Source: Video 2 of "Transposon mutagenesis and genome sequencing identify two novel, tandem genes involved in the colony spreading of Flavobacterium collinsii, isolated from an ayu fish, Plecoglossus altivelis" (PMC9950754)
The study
The authors work with F. collinsii GiFuPREF103, isolated from the gills of a diseased ayu fish. They made transposon mutants, screened them by colony form, and compared them with the wild type in cell movement, colony growth, surface properties and biofilms.

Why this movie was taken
It is one of three matched movies (wild type, FTN25, FTN26) of single cells on glass. FTN25 has a transposon insertion in pep25, predicted to encode a polysaccharide export protein. Cells from an overnight shaken culture were put in a tunnel slide, left 3 min, and filmed at 20°C by phase contrast; no fluorescent marker is used, and bacteria look dark on a light field. Single panel; the clock runs 00:00 to 01:00 (60 s) over 61 frames, about 1 s apart. Scale bar 50 µm.

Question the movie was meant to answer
How, if at all, do individual cells of this mutant move on a glass surface over one minute?

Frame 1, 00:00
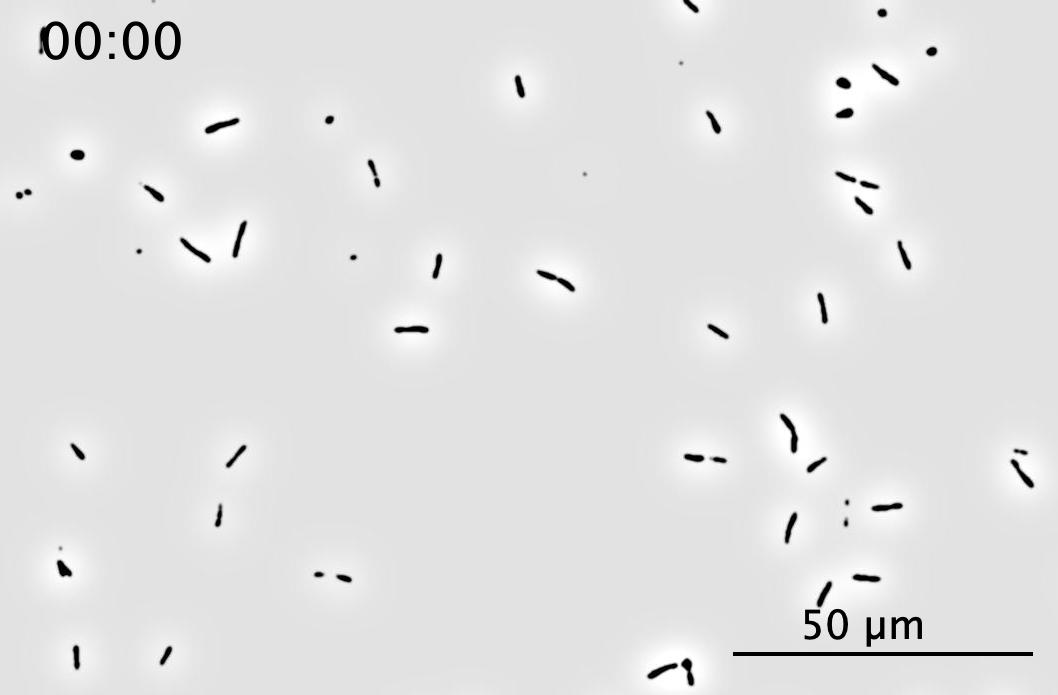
These are single cells of Flavobacterium collinsii, a fish-gill bacterium that has no flagella and can instead crawl over solid surfaces by gliding. In the well-studied relative F. johnsoniae, a motor in the cell envelope, driven by the proton gradient, carries the adhesin SprB along a helical track on the cell surface (PMC8986121). Where SprB grips the glass, the cell body is pulled forward, on average at about 1.7 to 2 µm/s (PMC8986121, PMC12239597). The type IX secretion system delivers these adhesins to the surface and shares its motor with gliding.

If this is FTN25, as the file match suggests, the disrupted gene, pep25, is predicted to help export polysaccharide across the outer membrane. Losing that coat could alter how cells grip or slip on glass, or how exposed the adhesins are, without breaking the motor. The next minute tests whether single cells still glide.

At the start, the cells are sparse and mostly separate, many of them rods about 3 to 6 µm long, lying flat in focus with no shared orientation, as expected after three minutes of settling. Several end-to-end pairs and constricted rods may be dividing, but a single rod arched or tilted off the glass would look the same. Compact, rounded dark bodies may be rods tilted up on one pole or coccoid cells. A still frame cannot yet show which cells are moving.

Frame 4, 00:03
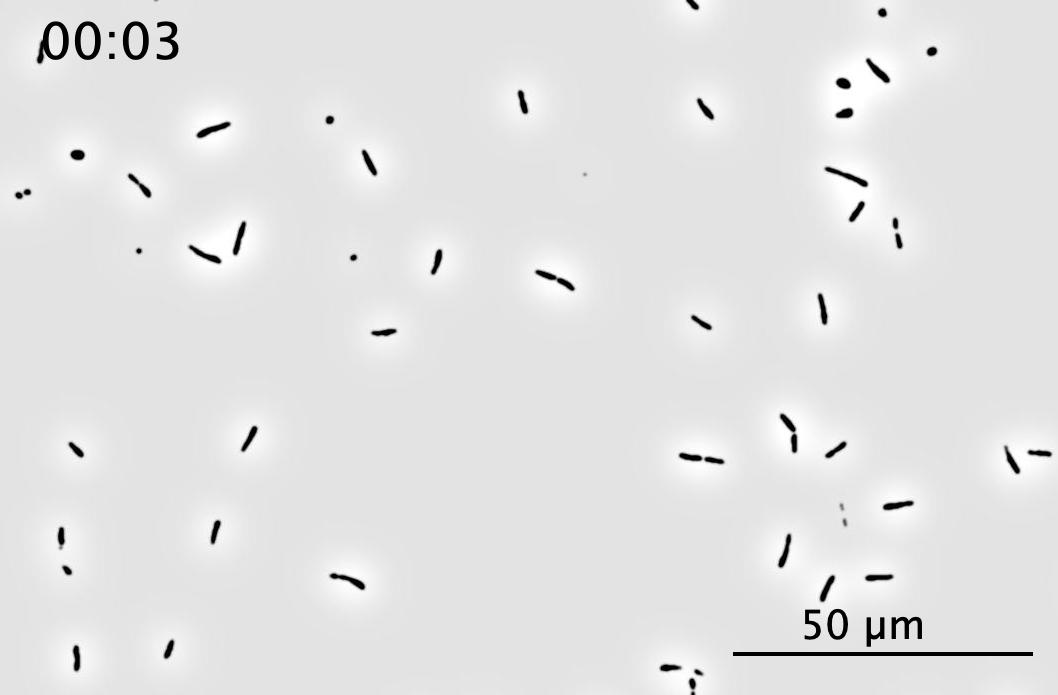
The mutant cells are gliding: a good share of the rods travel along their long axes in different directions, while close neighbours, such as the nearly vertical rod among moving cells, stay put. That mixture rules out flow or stage drift as the main cause. The faster rods, about a quarter of those visible, cover 3 to 4.5 µm in 3 s, roughly 1 to 1.5 µm/s, while about a third barely move. The fast ones are a little below the 1.7 to 2 µm/s averages reported for F. johnsoniae on glass (PMC8986121, PMC12239597), so in them the envelope motor and adhesins probably work.

One rod swings to a new orientation, passing through a compact, foreshortened shape. It probably pivoted on one gripping pole, as expected if adhesins there hold the glass while the rest lifts. That supports the tilted-rod idea for some compact bodies, though most others remain unchanged and may be stuck upright or coccoid.

Several end-to-end gaps close or open within a second or two, far too fast for division. They probably reflect body segments losing contrast as they lift or tilt.

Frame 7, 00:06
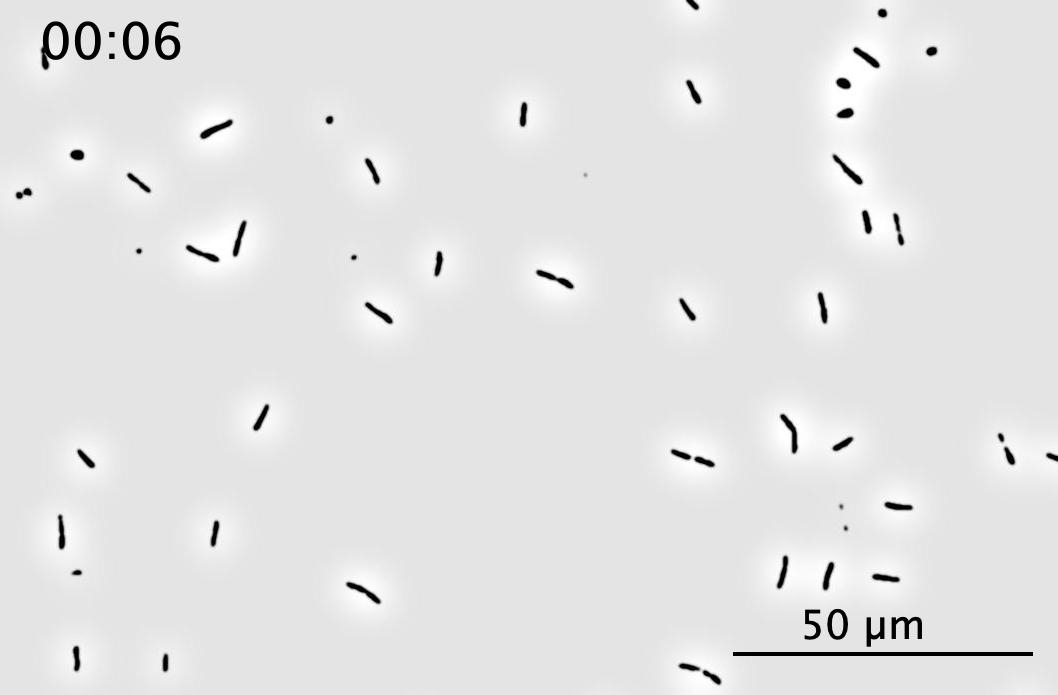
The mutant cells keep gliding and also steer, which suggests that adhesins grip unevenly along the body. One isolated rod advances about 4 µm along its axis in 3 s (about 1.3 µm/s), and several others cover roughly 3 µm, in differing directions. Speeds of these rods match the earlier estimate, so their propulsion looks steady rather than a brief burst after settling.

Two rods swing by roughly 40° or more within about a second, then glide on along their new axes. A sudden shift in which adhesins hold the glass could do this, letting one pole swing before the rest re-engages. A longer rod turns more gradually while one pole stays nearly in place, consistent with anchoring at that end.

The compact bodies and about two rods in five hardly shift beside moving neighbours. They may be stuck, or their motors may be inactive or pulling in opposition; the movie cannot separate these. Gaps in a stationary paired body close and reopen, again unlike division.

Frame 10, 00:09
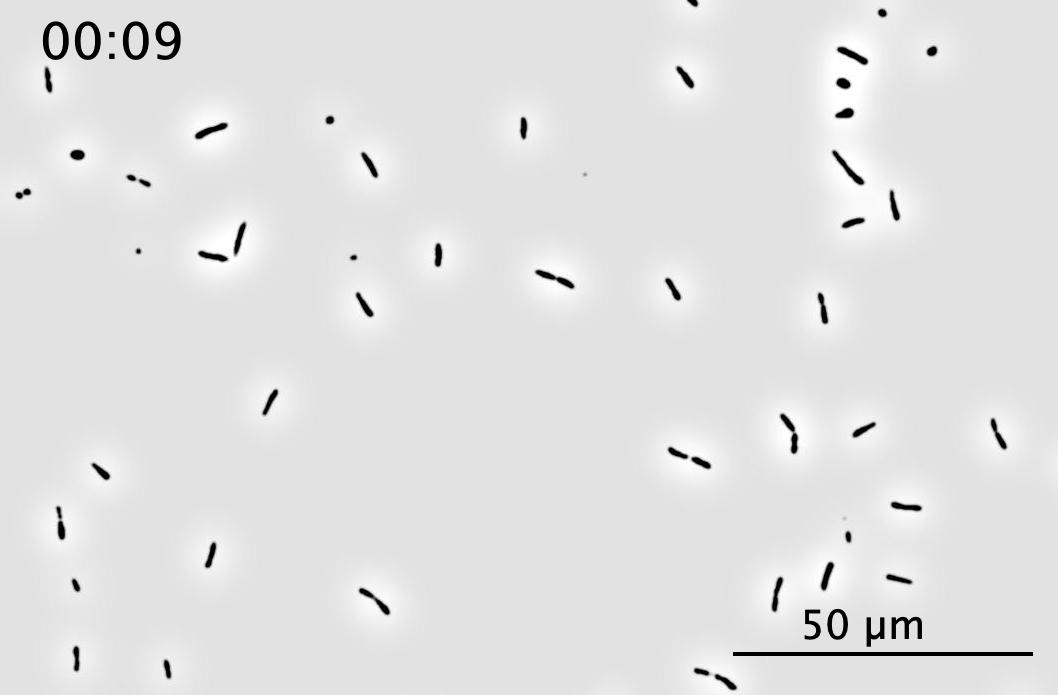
The mutant cells keep gliding at a similar pace. One isolated rod near the middle travels about 4 µm along its axis in 3 s (about 1.4 µm/s), the one timed earlier slows slightly to just over 1 µm/s, and several others cover 3 to 4 µm in different directions, so their motors are still delivering propulsion.

Turning is more abrupt. A short rod beside a gliding neighbour swings from near-vertical to near-horizontal within about a second, while the neighbour continues straight. Another rod tilts gradually one way, then swings back by about 45° with its centre almost fixed. Adhesins pulling differently along the body could produce such a turn, so it need not involve anchoring at one pole.

A two-part body glides about 3 µm as a unit, so its halves are probably still joined. The stationary bent body again shows a gap, always at its bend, so while rapid gap flicker is not division, some gaps may mark a real constriction or flexible junction.

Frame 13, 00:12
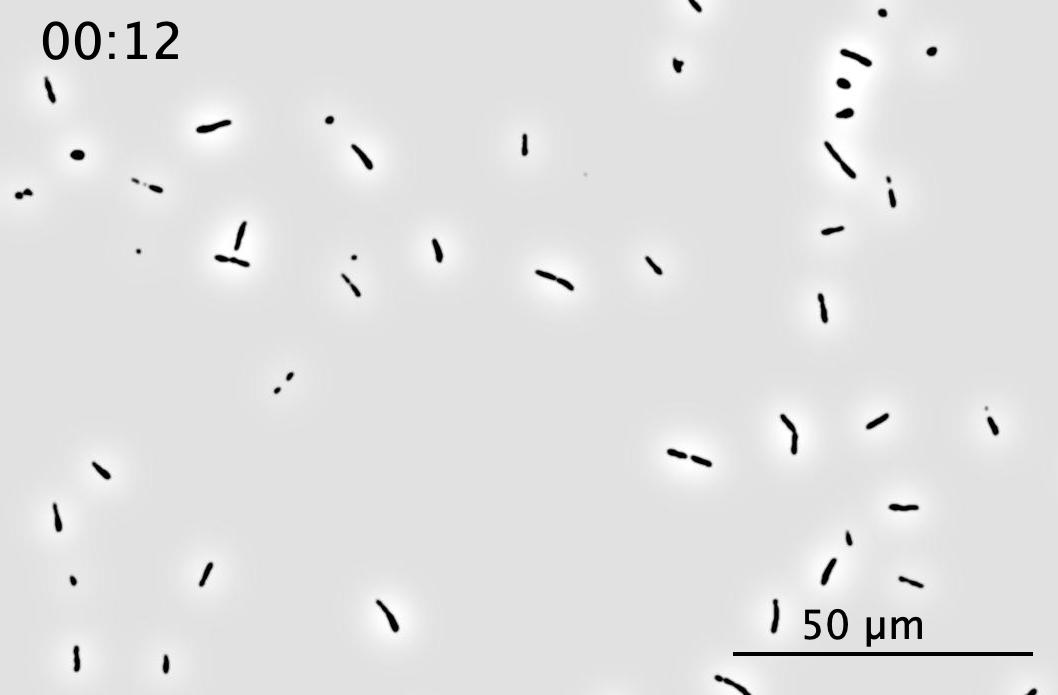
The mutant cells keep gliding, and contact with a neighbour does not stop them at once. One near-horizontal rod, travelling roughly 3 µm in 3 s, reaches the lower pole of a stationary, upright rod and overlaps it, so that by 00:12 its front end shows on the far side. It does not visibly drag the neighbour along, so strong adhesion between the two is not evident. Another isolated rod covers about 5 µm (nearly 1.7 µm/s), appearing shorter midway and then long again. Probably one end lifted while adhesins elsewhere kept pulling.

Another rod, near the top edge, foreshortens into a compact body as it advances, further support for some compact bodies being tilted rods. Part of its bent outline may come from a stationary speck it is passing. A third loses contrast along its middle while both ends remain dark, perhaps because it is arching or leaving focus.

The stationary bent body's gap closes, reopens and closes again at the same place. That fits a persistent narrow or flexible junction whose contrast flickers, but does not show separation.

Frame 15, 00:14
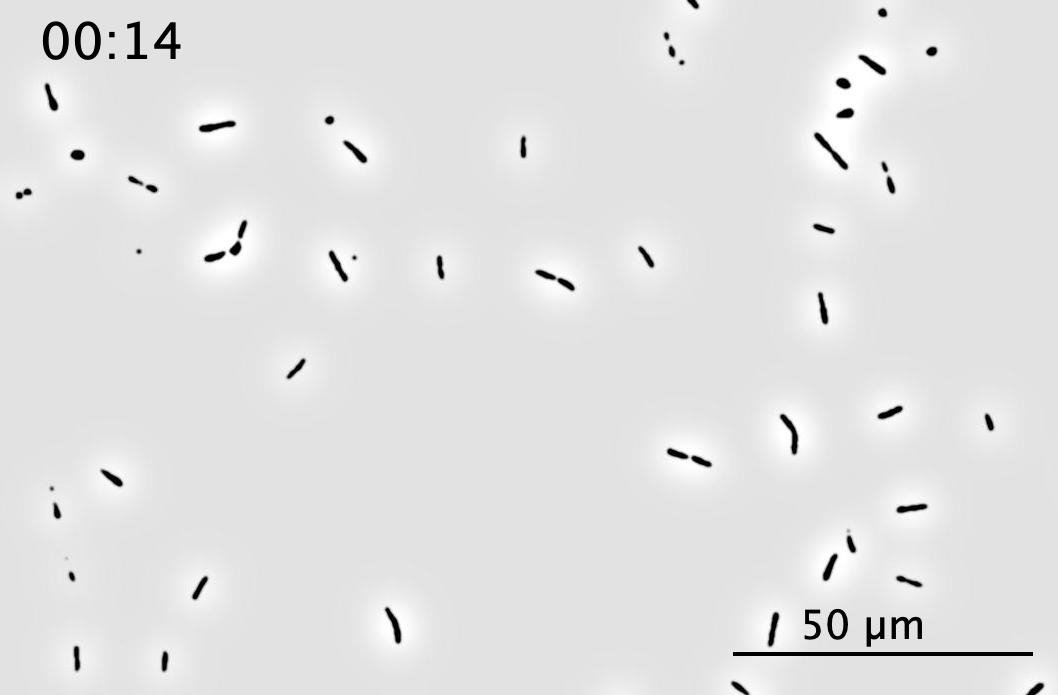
The mutant cells keep gliding, and two of them show how a split-looking body can be one moving cell. An isolated rod first seen as two dark spots fills in to a continuous body within 2 s while advancing about 3 µm. A second, with a pale middle, darkens as it travels about 4 µm past a stationary speck. At 1.5 to 2 µm/s, both hold full speed, so the middle was probably arched or out of focus while adhesins elsewhere kept pulling.

The compact cell near the top edge stretches into two segments about 4 µm long in all, as expected of a tilted rod settling flat; the dot at the end of that line is the stationary speck, not part of the cell. Another rod swings by roughly 30° in steady steps as it advances.

The near-horizontal rod at the contact backs off by about 1.5 µm, so its front end no longer shows beyond the upright rod. Gliding can therefore reverse within a second or two, although whether touching the neighbour triggered this is unknown. A dark body fills the junction, probably where the two rods overlap.

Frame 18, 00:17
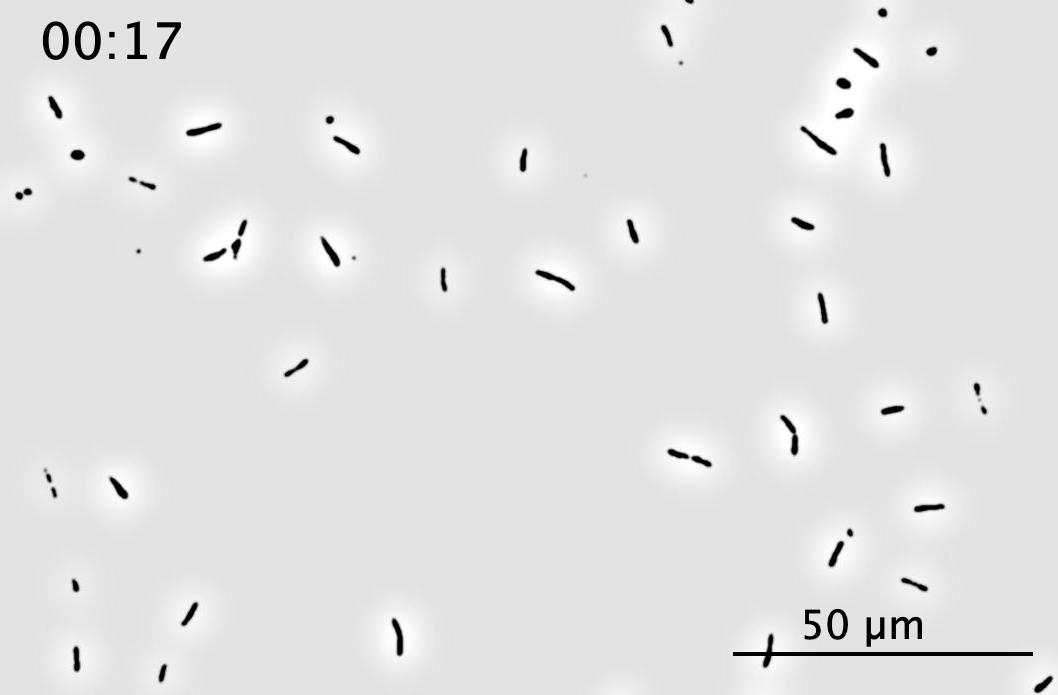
The mutant cells keep gliding, though their pace is uneven. Two isolated rods cover about 4.5 to 5 µm in 3 s, at least 1.5 µm/s, and one of them turns by some 15° as it goes. The rod that passed the stationary speck now covers under 3 µm, roughly 1 µm/s, so individual speed probably varies with how many moving adhesins grip the glass.

At the contact, the dark body joins the upright rod within a second, then a gap reappears. It is therefore probably that rod's lower half, overlapped by its neighbour's end, rather than a third cell. The near-horizontal partner now hardly moves, so contact, or an unrelated stall, may be holding it.

One moving two-part rod fills in as it advances about 2.5 µm, while a short rod near the right edge breaks into spots as it travels, consistent with segments lifting and settling during gliding. The bent body's gap reopens at the same junction without separation.

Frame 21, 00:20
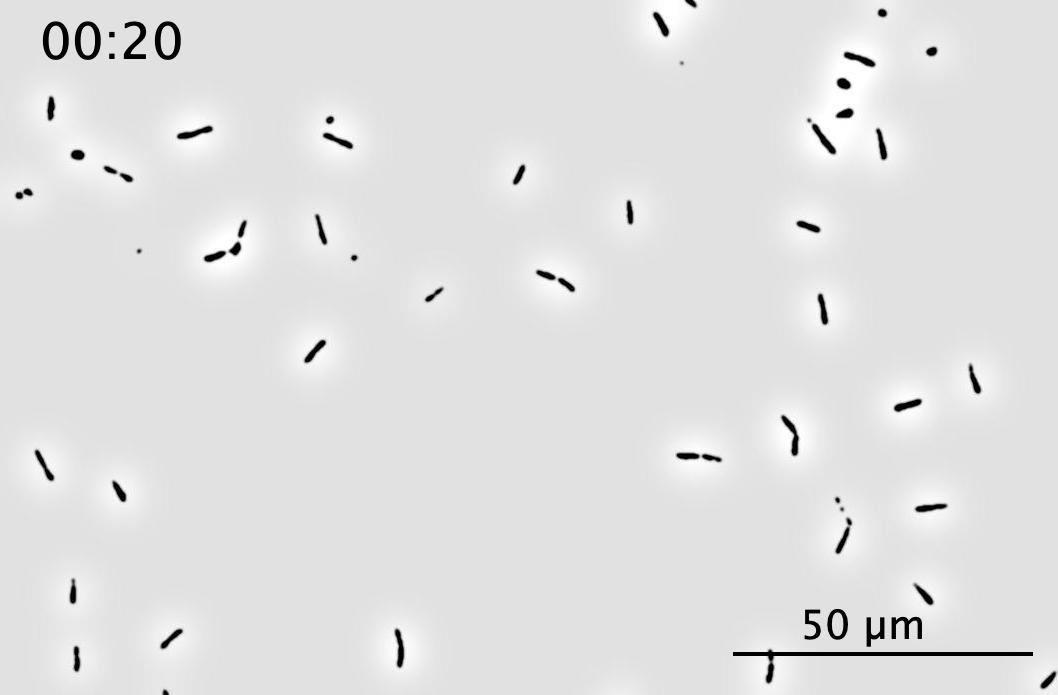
The mutant cells keep gliding, and another one reverses, which suggests their motor-driven adhesins can pull either way along the body. This short rod, below the cluster of compact bodies, slips about 2 µm one way over 2 s, then jumps roughly 3 µm back in the next second, rocking by some 35°. Probably the set of adhesins gripping the glass changed; back-and-forth motion is also known in F. johnsoniae (PMC12239597).

Other rods hold their pace, covering 4 to 5 µm in 3 s (about 1.4 to 1.7 µm/s). One near-vertical rod breaks into spots, re-forms, then swings by 30° or more within a second. The fragmented rods near both side edges become continuous while travelling about 3 µm, again favouring lifted segments over separate cells.

The near-horizontal contact partner remains stalled. The dark junction body now links to it and is gapped from the upright rod. Such switching is expected where two bodies overlap, and it does not show which cell lies on top.

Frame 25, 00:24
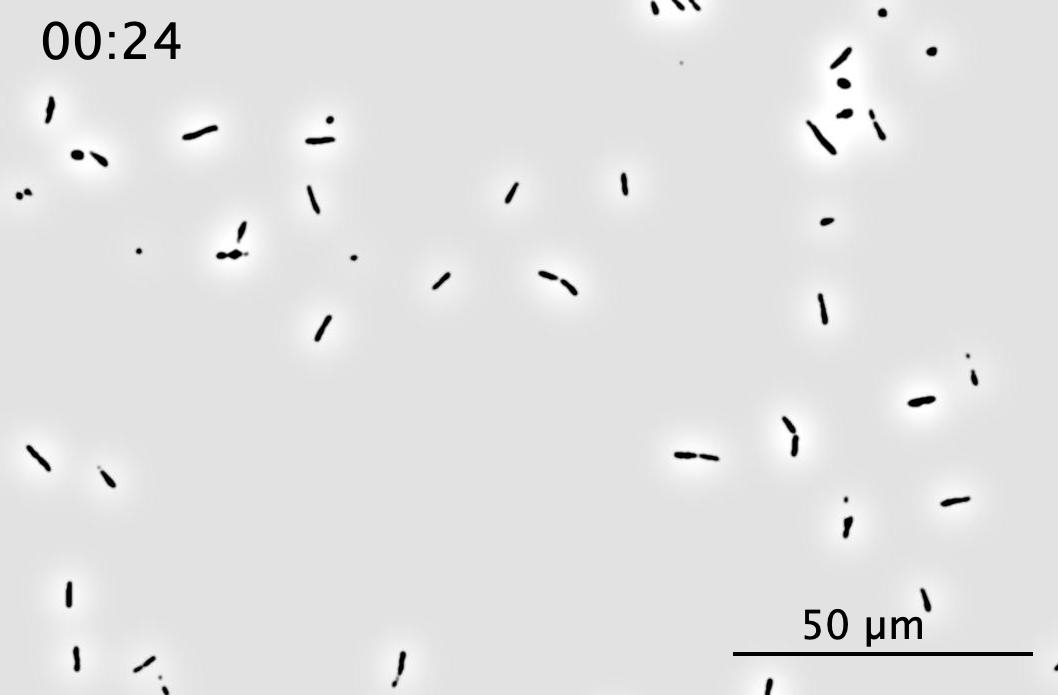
The mutant cells keep gliding, but individual propulsion comes in bursts and stalls. A near-vertical rod that had earlier passed the stationary speck barely advances for 1 s, briefly breaks into two spots, then covers roughly 2 µm per second once whole again, while two other rods slow after a quick start. Moving adhesins probably grip and lose the glass from moment to moment. Other rods stay steady, one near the lower left covering about 6 µm in 4 s.

The rod that reversed earlier travels about 3 µm and ends foreshortened to roughly half its length, another case of a moving rod tilting into a compact body. Above it, a rod beside a compact cell swings by some 60°, most of it within a second, probably on a changed set of grips.

The stalled contact partner moves again, by nearly 2 µm, and a speck shows beyond the upright rod as its front end apparently crosses that rod's lower pole a second time. The upright rod stays in place, so the stall was not a permanent bond.

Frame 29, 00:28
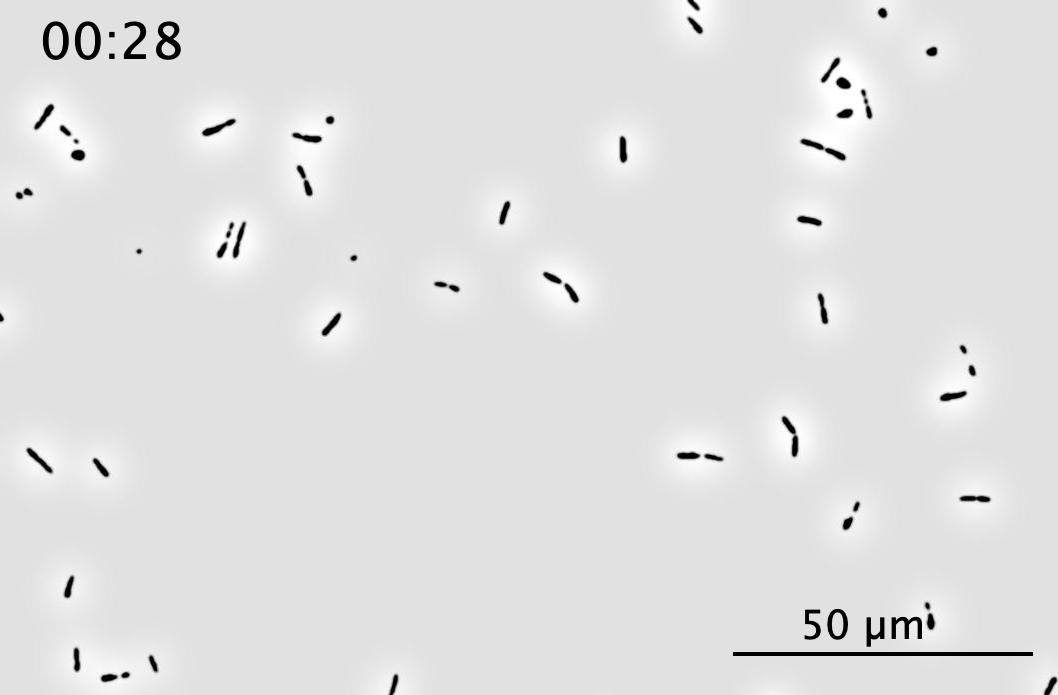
The mutant cells keep gliding, and several reorient as new parts of the body grip the glass. The formerly reversed rod goes from foreshortened to nearly twice as long within 1 s, shifting about 2.5 µm, then almost stalls, probably settling flat from a tilt. A rod beside a compact cell shrinks to a speck, and a segmented rod then appears on that cell's other side; this is probably the same cell lifting and swinging over.

Within about 2 s the contact pair changes from crossed to two parallel, upright rods. The near-horizontal partner probably pivoted alongside its neighbour. That neighbour shows the same outline, angle and place as before the contact, so it never moved, and the dark junction body was probably its lower half overlapped by the partner.

The long rod below the compact cluster turns by about 30°, mostly in 1 s, and both halves swing together despite a gap, so they are probably still joined. Steady gliders still cover 5 to 6 µm in 4 s, so propulsion persists.

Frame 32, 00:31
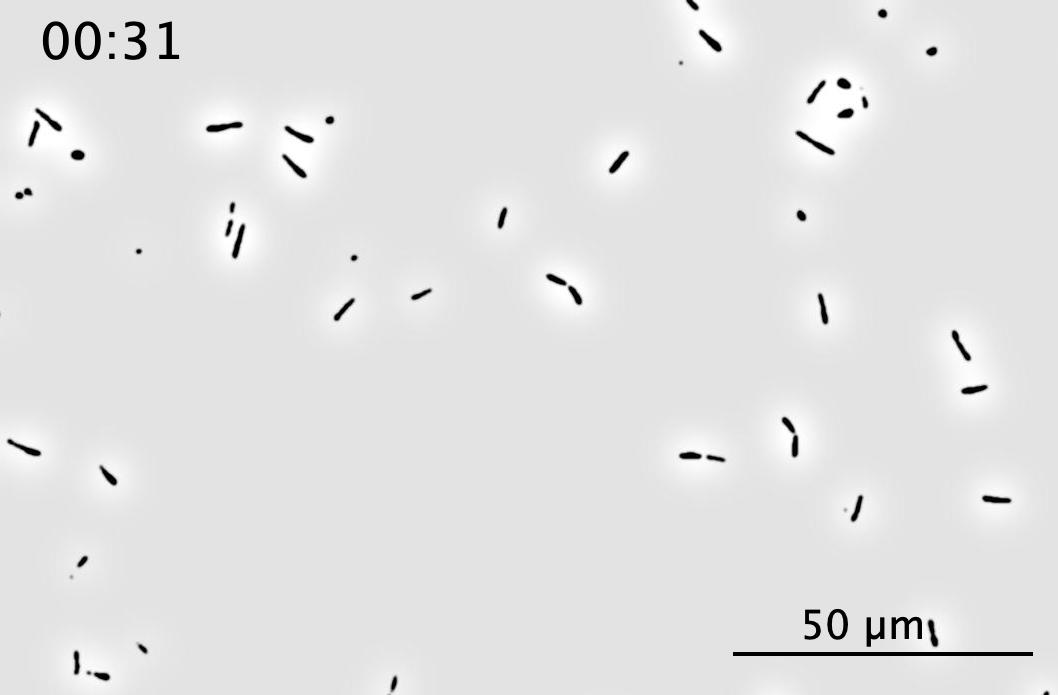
The mutant cells keep gliding, and one now stands up nearly on the spot. The short rod below the long one, probably the cell that reversed earlier, hardly travels for 2 s. It then foreshortens within 1 s to a compact body near one former end, as if that pole kept its grip while the other lifted off. This is the clearest case yet of a lying rod becoming a compact body.

The two parallel rods are not locked together: one slides about 3.5 µm along its partner, which stays nearly still, so any adhesion between them still allows slip. At upper left, a segmented rod becomes continuous, glides away from its compact neighbour and ends touching another rod's pole.

The long rod's gap closes as it moves about 2 µm, supporting joined halves. Rods near the right edge cover about 3.5 µm (roughly 1.2 µm/s), so propulsion continues at a similar pace.

